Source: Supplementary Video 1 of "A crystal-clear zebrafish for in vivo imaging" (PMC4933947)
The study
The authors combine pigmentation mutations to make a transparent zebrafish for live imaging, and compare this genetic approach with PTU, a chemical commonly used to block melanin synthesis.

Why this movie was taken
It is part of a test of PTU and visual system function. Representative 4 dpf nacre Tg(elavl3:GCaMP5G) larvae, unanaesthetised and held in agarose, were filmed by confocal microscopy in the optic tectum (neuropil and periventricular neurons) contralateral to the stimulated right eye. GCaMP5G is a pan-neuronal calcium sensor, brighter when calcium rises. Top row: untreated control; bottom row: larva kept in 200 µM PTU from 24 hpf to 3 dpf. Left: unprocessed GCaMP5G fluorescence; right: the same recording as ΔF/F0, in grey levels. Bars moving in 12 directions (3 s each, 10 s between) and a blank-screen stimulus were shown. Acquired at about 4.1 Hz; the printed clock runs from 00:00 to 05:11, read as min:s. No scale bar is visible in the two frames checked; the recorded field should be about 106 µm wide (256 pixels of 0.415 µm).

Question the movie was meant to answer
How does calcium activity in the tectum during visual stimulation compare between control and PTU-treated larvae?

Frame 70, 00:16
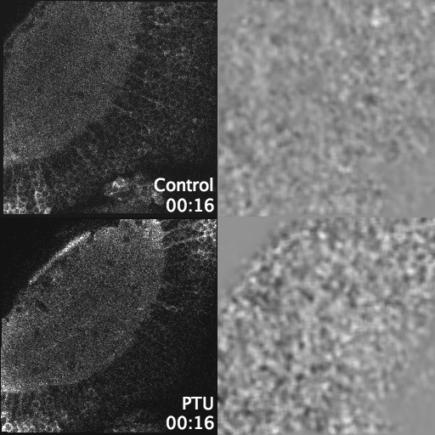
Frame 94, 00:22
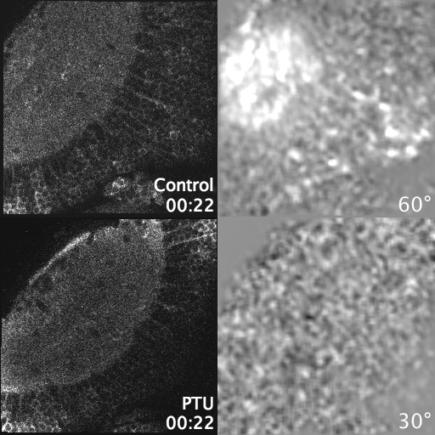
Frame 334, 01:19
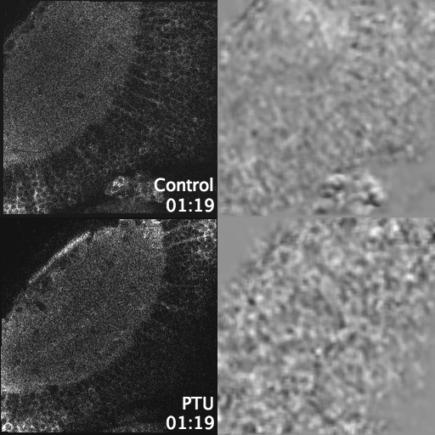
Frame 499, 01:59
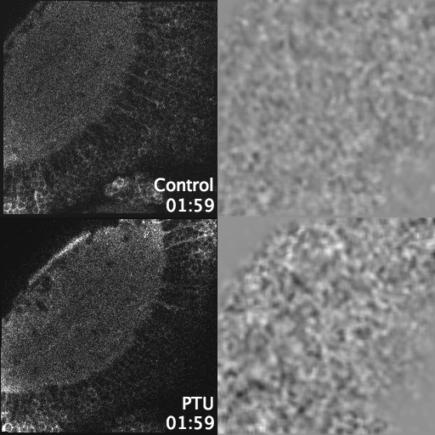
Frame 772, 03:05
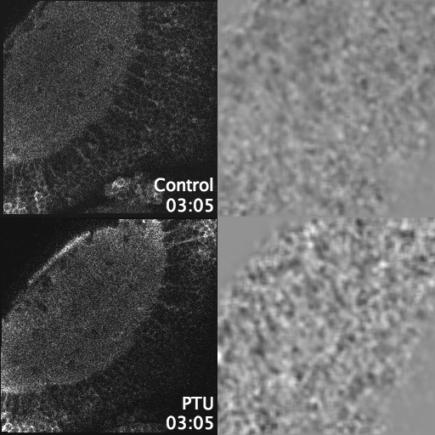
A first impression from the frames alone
PTU neuropil bursts recur roughly once a minute, as delayed retinal waves might. Seen (notes): brief local bursts at 00:12, 00:59, 02:39, 03:34 and 04:34, all outside stimulus labels. The gaps are about 47, 100, 55 and 60 s, so the spacing is near-regular if one event near 01:50 was missed or fell outside the plane. Established: immature retina produces spontaneous waves that drive tectal neuropil before vision matures. Inference: a PTU retina delayed by low thyroid hormone could still make waves while lacking normal visual drive. Tectum-intrinsic assembly bursts are the main alternative. Five events cannot prove a rhythm.

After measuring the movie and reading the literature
Brief spontaneous tectal bursts in PTU-treated and control fish
Small patches of the visual brain of one PTU-treated larva flashed five times in five minutes outside the displayed stimuli, but the flashes were too brief to resemble retinal waves, had no secure rhythm, and occurred in the one untreated larva too.

First, what could not be done: no retinal-axon label, eye removal, darkness or second larva is available, and only every third frame. The source of the bursts is therefore untested, and all counts are one PTU larva against one control.

The tectal neuropil is where retinal axons meet tectal dendrites, so a flash there may be retinal or tectal. The first reader saw five flashes outside the stimulus labels in the PTU larva and proposed delayed retinal waves about a minute apart.

All five flashes are real. They stand out in the raw panel (z 12-44) without image shift, and no negative event passes the same detector. The black spot before the largest is absent from raw and fits the paper's spline baseline.

The rhythm is not secure. Five events have CV 0.37 (P 0.052), and weaker events between them make spacing look random (P 0.29-0.39). One result goes the other way: adding a broad event at 105 s gives P 0.0004. That event was picked to fill the gap, follows image shear, and leaves out similar events, so I do not count it, but it should be stated.

The wave explanation fits poorly. Four of five bursts exceed half-peak in one kept frame and the fifth in two; the same measure finds 5-6.5 s responses in 12 of 13 control trials. Published zebrafish waves last 10-21 s, sweep the neuropil and end by about 84 hpf, and the fish imaged there were raised in the same PTU dose. The larva here is 4 dpf.

The control larva also bursts between stimuli: 9, 8, 5 and 3 events against 7, 4, 4 and 3 in PTU at rising thresholds, in equal time and with equal noise. The counts are compatible with equal rates but cannot prove them. Form is similar, not identical: the largest PTU burst is 0.74 against a control maximum of 0.27, and control events often last slightly longer. Periventricular cells join 3 of 5 PTU bursts and 3 of 8 control events; two PTU bursts are neuropil-only, so brief retinal input remains possible. Some broad events beside image shear may be movement-linked.

The best reading is ordinary spontaneous tectal activity, as in assemblies that survive eye removal. What is left is small: in this PTU larva the bursts remain although no label-locked response is detectable (P 0.95; control P 0.0005). The paper reports the lost vision in Fig. 2, not the bursts.

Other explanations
1) Delayed retinal waves, ~5%. FOR: neuropil patches; five strongest bursts mildly regular (P 0.052), six with 439 strikingly so (P 0.0004, post hoc). AGAINST: published waves last 10.6 s (electrical) or 21.5 s (calcium), recur every 107-131 s, occur at about 65-84 hpf and sweep the neuropil; 0 of 5 bursts here last like that. The published imaging fish were raised in 0.003% PTU, and RGC recordings (PTU use not stated for them) found waves in 0/92 cells after 3.5 dpf. Control events also argue against a PTU-specific cause.
2) Brief non-wave retinal input, ~12%. FOR: bursts 55 and 895 have no cell-body signal. AGAINST: no response to bars. Needs an axon label.
3) Movement-linked activity, ~10% for the five; likelier for some broad events. FOR: strong shear beside 2 of 5 broad events (436 before 439; 1066). AGAINST: 0 of 5 local bursts have shear in the preceding kept frame. The score is confounded by brightness at the burst, and two thirds of frames are missing.
4) Noise, drift or baseline artefact, <2% for the five; true for the dark patch at 664.

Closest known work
Nearest opened: PMC6021757 (review of Romano 2015, Pietri 2017, Avitan 2017): spontaneous compact tectal assemblies, 2.5-9 dpf, persisting after enucleation. Same: local spontaneous tectal activity independent of vision. Differs: mainly cell-body assemblies, no PTU comparison. The primary papers were not opened. Left as new: only that such bursts are seen in one PTU larva without visual responses.
PMC5025778 (Zhang 2016, opened): retinal waves reaching tectal neuropil. Same: spontaneous GCaMP5 neuropil activity. Differs: 2.5-3.5 dpf, 10-20 s, sweeping.
PMC8075578 (opened in passages): spontaneous and evoked tectal activity from 4 dpf; no PTU comparison.
PMC6161857 (abstract only): model of assemblies without afferent input.
PMC3384602 (abstract only): PTU reduces eye size, possibly through thyroid hormone.

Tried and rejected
Drift (0.3 px or less). Rhythm: depends on the list; the six-event version with 439 is post hoc. Noise difference between larvae: rejected, equal gap noise, 0 negative events. My first draft said burst 667 had little cell-body activity; measured against gap frames it is in the top 3%, so corrected. Shear score is confounded by evoked brightness in control, not used for rates. PTU label-locked response: none. Video 3: uninformative for waves.

